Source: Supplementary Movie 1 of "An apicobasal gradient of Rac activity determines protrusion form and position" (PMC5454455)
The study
The authors film single labelled epithelial cells in the notum (dorsal thorax epithelium) of living Drosophila pupae, about 12-15 h after puparium formation. They test how polarity proteins and the small GTPase Rac affect the actin-based protrusions that cells form at different heights between apex and base. Earlier work had described filopodia and lamellipodia at the base of wild-type cells.

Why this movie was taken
It is part of the description of cells lacking the basolateral polarity protein Discs large (dlg). One labelled dlg mutant cell within the epithelial sheet is shown. The caption does not name the label; the text indicates GFP:Moe (the actin-binding domain of Moesin fused to GFP), which reports actin filaments, expressed in well-spaced cells with Neuralized-Gal4. Single greyscale panel; each frame is a confocal projection of the basal 6 µm of the cell. Frames are about 25 s apart, with a printed clock running from 00:00:00 to 00:12:25 (h:min:s). Scale bar 10 µm.

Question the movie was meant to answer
What do the basal protrusions of a dlg mutant cell look like, and how do they behave over time?

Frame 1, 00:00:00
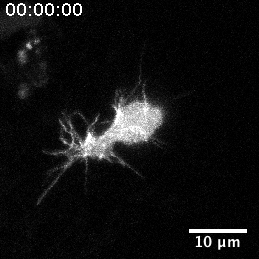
The notum is a single-layered epithelium whose cells are joined by apical junctions, while their basal ends push actin-rich protrusions between and beneath their neighbours. In wild-type cells, earlier work describes basal filopodia, built on bundled actin, and lamellipodia, which in other cells rely on Rac-driven branched actin. Discs large, working with Scribble and Lgl, helps define the basolateral domain; the experiment asks whether losing it changes the form or dynamics of these protrusions. GFP:Moe, the probable label, binds actin filaments, and the unlabelled neighbours fill the dark surroundings.

This dlg mutant cell already has an extensive basal protrusive array, so it can still build filopodia. Its basal region is elongated, with a rounded lobe tapering into a narrower foot. The foot carries most of the protrusions: straight filopodia, the longest about 10 µm, and kinked, forked ones whose bases are joined by fainter sheet-like actin, perhaps small lamellipodia. The lobe bears finer processes, one also reaching roughly 10 µm. Strong signal at several protrusion roots suggests concentrated actin, although the projection also sums overlapping structures and the lobe's diffuse signal probably includes unbound reporter. One frame cannot show which protrusions are growing, nor whether this asymmetry is due to losing dlg.

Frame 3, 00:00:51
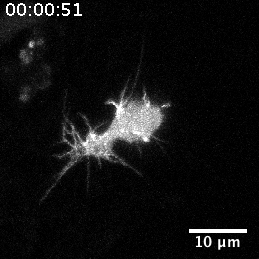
The dlg mutant cell is rebuilding parts of its basal array within tens of seconds while leaving other parts in place, so losing Dlg has not frozen protrusion turnover. At the side of the foot, one filopodium gains about 4 µm, reaching well past the kinked processes at its base. That is roughly 0.1 µm/s, a plausible rate for actin polymerising at a filopodial tip, though part of the gain could be a process tilting into the imaged depth. Beside it, a looped process opens into a straighter one, and a sideways filopodium shortens by 1–2 µm, mostly in the first half of the interval.

On the lobe, a tangle of fine processes gives way to a straight filopodium, and short, bent, actin-rich projections appear at its margin. A compact GFP:Moe accumulation also forms at its edge, probably new local actin assembly. The foot's longest straight filopodia barely change length, suggesting more stable bundles or balanced assembly and disassembly. Comparison with wild-type is still needed.

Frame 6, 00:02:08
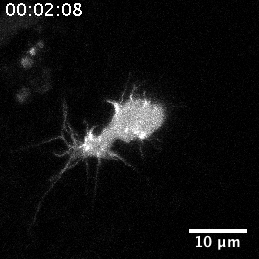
The dlg mutant cell is redistributing its reach, withdrawing one long filopodium from the lobe while extending others from the foot. The lobe filopodium retracts steadily, by about 8 µm in 77 s (roughly 0.1 µm/s), leaving a short, kinked remnant. Its strong, briefly hooked tip midway and the later kinking suggest a bundle buckling or folding as it is pulled back, though inward actin flow and tip disassembly cannot be separated here.

Meanwhile, the foot's longest filopodium gains about 5 µm, mostly in the last 50 s, and bends; a side process and a former stub each reach about 8–9 µm. Its pause was therefore temporary, while two other straight foot filopodia still keep roughly their reach. The flank filopodium that grew earlier gains another 1–2 µm until 00:01:42, then shortens by almost 4 µm within 26 s, switching directly from growth to retraction.

Near the neck, a process curls and shortens, leaving dense GFP:Moe at its base, probably collapsed or reassembled actin. The lobe-edge accumulation persists but changes shape. Growth and retraction occurring together suggest local control of each protrusion.

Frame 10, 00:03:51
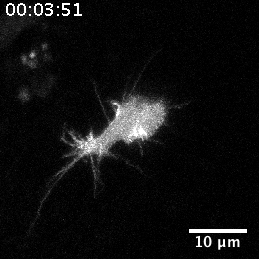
The dlg mutant cell is dismantling much of one flank of its foot while probing new territory from the neck and lobe. On that flank, the longest sideways filopodium shortens slowly until about 00:02:59, then largely disappears within 50 s. A neighbouring process loses about 4 µm, leaving a cluster of short, curved projections. This fits inward pulling combined with loss of tip assembly.

Meanwhile, the neck makes a straight filopodium where none was visible at 00:02:59; it reaches about 8 µm by 00:03:51. That is roughly 0.15 µm/s, plausible for fast tip polymerisation. One lobe filopodium reaches about 10 µm, and another emerges from the lobe's far end. Long-filopodium initiation therefore isn't confined to the foot.

The foot's longest filopodium shows little net change, so individual protrusions keep different timetables. GFP:Moe intensifies and spreads inward from the lobe margin late in the interval, probably as local cortical actin assembly; no new protrusion there accounts for it.

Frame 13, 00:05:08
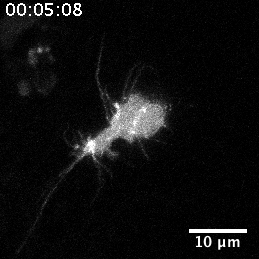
The dlg mutant cell is now concentrating its reach into two very long filopodia at opposite sides while pulling in many shorter processes. The neck filopodium nearly doubles to about 15 µm, kinked midway, at an average of roughly 0.1 µm/s. The foot's longest gains about 3–4 µm, ending its pause. Both fit renewed tip assembly.

Meanwhile, the foot's curved flank projections thin out and a side process draws back by several micrometres to a curled stub. GFP:Moe grows denser at the foot's root, perhaps as retracted bundles feed actin back there. One lobe filopodium shortens and folds over at its tip; the far-end one thickens distally, then is reduced to faint puncta, by collapse, breakage or leaving the imaged depth.

The lobe-margin GFP:Moe patch shrinks while a streak sharpens across the lobe. The streak already spans most of the lobe by 00:04:17 and then keeps nearly the same line, so no advancing front is seen. A ridge or fold of membrane, or a fixed band of cortical actin, explains this at least as well as a wave of actin assembly.

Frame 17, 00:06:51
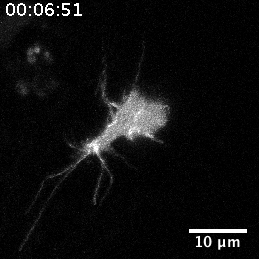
The dlg mutant cell is now reshaping existing filopodia more than gaining overall reach. The neck filopodium buckles by 00:05:34, its folded part rich in GFP:Moe, then a straight process occupies its place by 00:05:59, by re-extension or unfolding. A short actin-rich projection from the lobe meets it, and by 00:06:51 the two look continuous, suggesting filopodial coalescence, though overlap in projection could mimic this.

From the foot, a branch peels away from the longest filopodium. At 00:05:34 a faint distal strand already reaches within 1–2 µm of the branch's final reach; it dims at 00:05:59, then strengthens and swings outward with a sharp kink. This fits a composite bundle splitting more than fast new growth. The parent filopodium straightens with little net growth. Of two neighbouring lobe filopodia, one unfolds and gains a few micrometres of reach while the other withdraws.

The lobe streak holds its line until 00:05:59, then fades to a remnant on the same line as GFP:Moe concentrates at the margin, where short projections appear. That fixed position favours an anchored ridge, fold or actin band over a travelling zone; the margin actin may separately be seeding protrusions.

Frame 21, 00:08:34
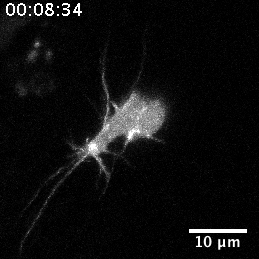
The dlg mutant cell turns its concentrated margin actin into a new protrusion while straightening filopodia elsewhere. At the lobe edge facing the foot, the GFP:Moe patch compacts and intensifies; only after 00:08:08 does a strand appear at it, reaching at least 4 µm by 00:08:34 and crossing the foot's processes. At about 0.15 µm/s or more, fast tip polymerisation is plausible. The order, and the thicker root at the lobe, suggest that the patch seeds it, although a foot filopodium reaching the patch would look similar. A short streak reappears across the lobe at 00:07:42 along its earlier line, as a persistent ridge or fold would.

The neck filopodium parts from the lobe projection at 00:07:16 but meets it again by 00:07:42, so their contact is intermittent. Near its base it forms a hairpin at 00:07:16; by 00:07:42 this is gone and a kink lies about 6 µm farther out, before smoothing. The same bend may have moved along the bundle, or one fold may have relaxed while another sharpened.

On the foot, one fork arm withdraws by several micrometres, mostly after 00:07:16, while its neighbour persists. The branch beside the longest filopodium loses its kink and lies closer to its parent, with little change in reach, consistent with bundles realigning. Dense GFP:Moe remains at their shared root.

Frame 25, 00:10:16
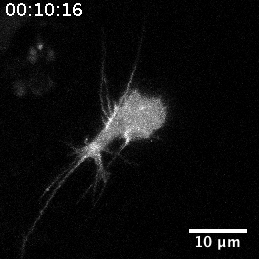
The dlg mutant cell shifts its concentrated actin from the foot's root and lobe margin to the neck, where its long protrusions are reorganised. A thin filopodium that began to show at 00:08:34 stands out from the neck by about 6 µm at 00:08:59 and is gone by 00:09:25, through rapid withdrawal or leaving the imaged depth. GFP:Moe builds up along the neck edge from 00:08:59 and forms a bright band by 00:09:25. The neck filopodium then resolves into at least two strands, through new assembly or unzipping of a composite bundle. The neighbouring long lobe filopodium kinks, then straightens, its visible base now nearer this band, perhaps through lateral sliding along the cortex.

The lobe-margin patch narrows to the root of its new strand, visible for about 6 µm before it merges with the foot's fork. This continues to fit the patch seeding that protrusion.

At the foot, the branch beside the longest filopodium bends and retracts by 4–5 µm between 00:08:59 and 00:09:51 (roughly 0.1 µm/s), while its parent gains about 1 µm. The fork frays into fine filopodia joined by faint actin, possibly a small lamellipodial web. The lobe's far-end filopodium also largely withdraws.

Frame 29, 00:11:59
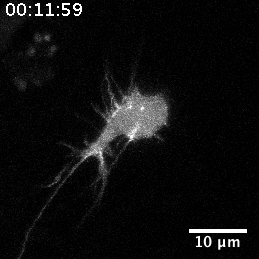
The dlg mutant cell is now shortening its neck and lobe filopodia while extending others from the foot. The neck filopodium loses about 3–4 µm (roughly 0.03–0.04 µm/s), and at 00:10:42 its base coils into a bright knot, as if bundle were being pulled in and folded there. The neighbouring lobe filopodium holds its length until 00:11:33, then its distal half fades and the rest dims, by rapid withdrawal or leaving the imaged depth.

The neck's GFP:Moe band breaks into foci at protrusion roots, several short projections appear there from 00:11:08, and some reach about 3 µm. Cortical actin may therefore be redistributed into new bundles, or reassembled at sites where older ones are pulled in.

At the fork, the frayed processes become dominated by one curved filopodium that gains nearly 5 µm, perhaps by bundling as well as tip assembly. The branch beside the longest filopodium extends by 1–2 µm, hooks, then folds back in the last 26 s. The lobe-margin patch remains at its strand's root, extending into the lobe.

The longest filopodium advances past the edge of the imaged field from 00:10:42, so its further growth cannot be followed.

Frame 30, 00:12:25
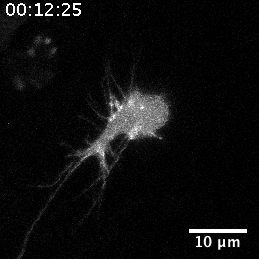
The dlg mutant cell is still remodelling its basal protrusions as the movie ends. The branch beside the longest filopodium opens out from its fold and its tip moves about 3 µm outward. At roughly 0.1 µm/s, tip assembly could account for this, but unfolding of existing bundle probably contributes.

At the fork, the dominant curved filopodium frays again, so its apparent bundling was short-lived. A straight process now reaches about 3 µm farther; it lines up with the lobe-margin filopodium and may be its continuation across the fork, or a separate foot filopodium. The margin patch broadens as a second strand appears near that root.

On the neck, one short projection becomes longer, thinner and curved, while GFP:Moe foci extend into the filopodial bases, supporting actin reorganisation into protrusions.

Over 12 minutes, this cell without Dlg kept making, bending and withdrawing long filopodia, but showed few clear sheet-like protrusions. Whether that balance reflects Dlg loss requires wild-type comparison.

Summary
Epithelial cells of the notum are held together apically, while their basal ends send actin-rich protrusions among their neighbours. GFP:Moe, the probable label, shows this dlg mutant cell continually rebuilding that array. At 00:00:00 the foot carries many straight, kinked and forked filopodia with fainter actin between their bases. By 00:02:08 a lobe filopodium has withdrawn about 8 µm while foot filopodia have lengthened. Between 00:02:59 and 00:05:08 much of one foot flank is dismantled, and a new neck filopodium reaches about 15 µm. By 00:06:51 fewer, longer filopodia dominate, the longest spanning about 20 µm; its tip leaves the field at 00:10:42. Actin concentrates at the lobe margin, where a strand appears after 00:08:08, and along the neck by 00:09:25. From 00:10:16 to 00:12:25 neck filopodia shorten, short projections appear and the foot's fork is bundled and frays again. Length changes of roughly 0.03–0.15 µm/s fit tip assembly and disassembly, with bundle pulling, bending and unfolding probably contributing. The label dims by about a third over the movie, so late, faint tips may be underestimated.

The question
The movie clearly describes the protrusions of this one cell. They are mainly long, thin filopodia, often kinked, forked or sharing roots, and they extend, pause, buckle, split and withdraw independently over tens of seconds to minutes. Sheet-like actin is sparse and ambiguous: faint webs appear between foot filopodia at 00:00:00 and in the fork at 00:10:16. Compare 00:00:00, 00:02:08 and 00:06:51 for turnover, and 00:10:16 with 00:12:25 for strand reorganisation.

It answers only partly what Dlg does. The study's wild-type movie also shows long, moving filopodia, but that cell has broader sheet-like extensions, including a web at one end in its first frames. Published wild-type notum cells likewise make basal filopodia and lamellipodia, with a mean filopodial lifetime of about 500 s (PMC3104346). In the lgl mutant movie, some cells share the rounded lobe and protrusive end with many long filopodia. Fewer sheets without loss of filopodia therefore fits, but one dlg cell and one main wild-type cell, imaged at different brightness, cannot establish it, and the 6 µm projection hides protrusion height.

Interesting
1. Cortical actin may seed protrusions. The lobe-margin patch compacts before a strand appears, and neck actin resolves into foci at protrusion roots. Confidence is moderate for the sequence and low for causation, because the strand could have come from the foot. The lobe streak keeps one line for several minutes, so it looks more like a ridge, fold or fixed actin band than a travelling wave. Imaging GFP:Moe with a membrane marker and a Rac activity sensor, then inhibiting Arp2/3 or formins, would test this.

2. Filopodia may be composite bundles under load. They kink, form hairpins, split and realign. In other cells, filopodia buckle and coil as their actin core twists (PMC8960877), so twist could contribute here. The shape changes are clear, but the forces are unknown. Faster imaging would show whether a kink really moves along a bundle, and laser cutting single filopodia, with labelled neighbours and matrix to reveal attachments, could separate compression from tethering.

3. The foot exchanges many protrusions for a few very long ones. Competition for actin or local stabilisation could cause this, and the longer reach might extend the basal protrusion-mediated Notch signalling known in the notum (PMC4958321). Confidence is moderate for the trend and low for its function. Tracking many mutant and wild-type cells alongside a Notch reporter would test it.

